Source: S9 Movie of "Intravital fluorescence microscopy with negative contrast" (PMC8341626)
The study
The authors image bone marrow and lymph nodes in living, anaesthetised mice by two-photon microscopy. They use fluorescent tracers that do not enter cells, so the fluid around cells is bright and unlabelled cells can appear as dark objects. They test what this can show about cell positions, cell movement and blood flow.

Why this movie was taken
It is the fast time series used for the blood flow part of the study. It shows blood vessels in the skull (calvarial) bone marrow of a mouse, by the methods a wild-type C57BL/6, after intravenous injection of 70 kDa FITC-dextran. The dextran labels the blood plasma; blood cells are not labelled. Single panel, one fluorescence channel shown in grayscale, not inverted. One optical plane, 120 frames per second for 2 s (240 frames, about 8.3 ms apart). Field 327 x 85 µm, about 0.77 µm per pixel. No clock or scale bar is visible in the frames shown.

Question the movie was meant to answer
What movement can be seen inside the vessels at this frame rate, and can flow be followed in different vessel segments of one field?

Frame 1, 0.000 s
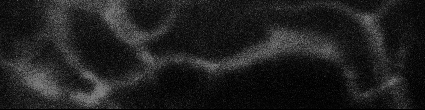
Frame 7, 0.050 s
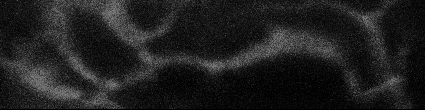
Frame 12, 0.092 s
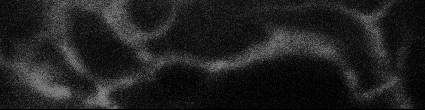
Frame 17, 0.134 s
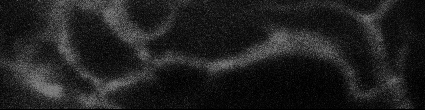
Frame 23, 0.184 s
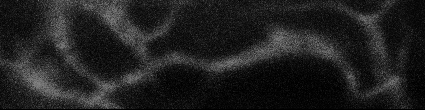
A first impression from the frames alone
A vessel fed from both ends has a stub on its upper wall that could be its hidden exit. Seen: plasma drifts in slowly from the neck, while cell-sized gaps enter the opposite end from the narrow link. The vessel shows no obvious swelling. A pointed shoulder on the upper wall, where the vessel widens from the neck, is present throughout and was not explained in the notes. Known: inflow must equal outflow in a vessel of constant volume. Inference: an outlet lies out of plane, and the shoulder is a visible candidate for its root. Converging flow into one drain would fit a collecting sinusoid. The movie does not show plasma leaving by the shoulder.

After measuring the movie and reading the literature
Two blood streams meet away from the stub
In one wide vessel of living mouse skull marrow, blood enters from both ends and the streams meet at one steady place, so an exit out of the imaged plane is likely, but that place lies about 40 µm past the pointed stub suggested as the exit.

The tests that would settle this finding could not be run: there is no stack of this vessel, and 0 of the 2 other movies opened could test it. The exit is therefore inferred, never seen. Everything below concerns one vessel in one mouse, for 2 s.

The vessel is fed from both ends. Dark cell gaps and bright plasma plugs enter from the neck at about 100 µm/s and from the narrow link at about 250 µm/s. There is no drift, and the projected area of the wide part varies by 1%. Volume balance then asks for a route out of the plane. That part of the first reader's reasoning stands, as inference.

The shoulder as that route is not supported. The reader said that a meeting point elsewhere would refute it. On 5 of 5 parallel paths over the whole movie the velocity changes sign once, near x 326, y 50, and the same holds with the surge at frames 130-132 left out. Two-dimensional vectors agree. The shoulder is about 40 µm upstream, and flow passes it. A bright plug can be followed from beside it to x 323; after that it is lost. Nothing crosses the meeting point above chance, though the right-to-left value is near the limit, while controls inside the neck and the link pass.

Some results go the other way. In 23 of 40 short path-blocks there is also an extra sign change, mostly in the slow stretch beside the shoulder; it does not survive longer averaging. The shoulder's base carries weak signal (p 0.007 and 0.009). Its apex, middle and tip carry none, and signals of 3% would have been found there in 80-99 of 100 trials, but 2% often not. A dimmer side stub in the same field does show traffic. Cell-free plasma leaving by the shoulder would be invisible. Flow also speeds up just past it, which may be changing depth or added inflow.

The best reading is a confluence that leaves the plane near x 326, where the mean image has a bright patch. Two overlapping vessels that dive separately are not excluded.

The paper plots opposite slopes for neck and link in Fig 6b and only speed in Fig 6d; the passages read do not mention a meeting point. Fig 1, S1 Fig, S2 Fig and S1 Table add nothing on this vessel. The nearest other papers opened, PMC7156750 and PMC6048163, show no such case in the passages read. Joining streams are ordinary. What is left as new is where they meet in this vessel, so interest is low.

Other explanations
1. Shoulder is the main exit. For: its position on the wall; weak signal at its base; plasma-only outflow would not show; extra short-window crossings beside it (23 of 40). Against: on 5 of 5 paths over the whole movie, flow passes it and meets the other stream about 40 µm on. About 5%.
2. Two vessels overlap in projection and each dives near x 326 without a shared exit. For: one plane only. Against: continuous lumen in the mean image. Not excluded; about 13%.
3. Added inflow from out of plane just past the shoulder, as a side contribution. For: speed rises from 38 to 121 µm/s between x 278 and 298, modulation from 0.034 to 0.075. Against: a lumen becoming shallower would do the same; the inward vectors at y 33 are window bias. About 15%, and compatible with the best reading.
4. Aliased direction in one limb. Against: steps of 1 and 3 px per frame with continuous stripes, lags 1-5 agree in the link. Under 2%.
5. Drift or focus change. Against: checks. Under 1%.

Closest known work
PMC8341626 (source; passages and figures opened) is nearest: same vessel, opposite slopes plotted in Fig 6b. Left as new: where the streams meet, and that it is not at the shoulder.
PMC7156750 (passages opened): calvarial marrow vessel types in vivo, one followed from artery to sinusoid; same tissue, no meeting point in the passages read.
PMC6048163 (passages opened): velocity and direction of red cells in a whole field, ear skin; similar measurement, other tissue, no such case in the passages read.
Other papers were seen only as search results. Streams joining at a venous confluence are established knowledge.

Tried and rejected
Lag maps from three reference points: correlations over long lags are within chance (null median 0.45, 95% 0.68), so not used, and the r 0.70 from path 120 to 150 is weak by itself. Shoulder kymograph: r 0.23-0.31 beyond the body. Width-times-speed flux: not constant along the vessel because depth is unknown, so no flow balance was made; the figure of about 7,000 µm2 inflow in 2 s is only rough. Inward vectors at the walls: window bias. Surge at frames 130-132: neck and wide part jump 3-5 px per frame, with larger frame differences at two steps; pulse or lost frames not resolved; result unchanged without it. S1 kymographs: uninformative.

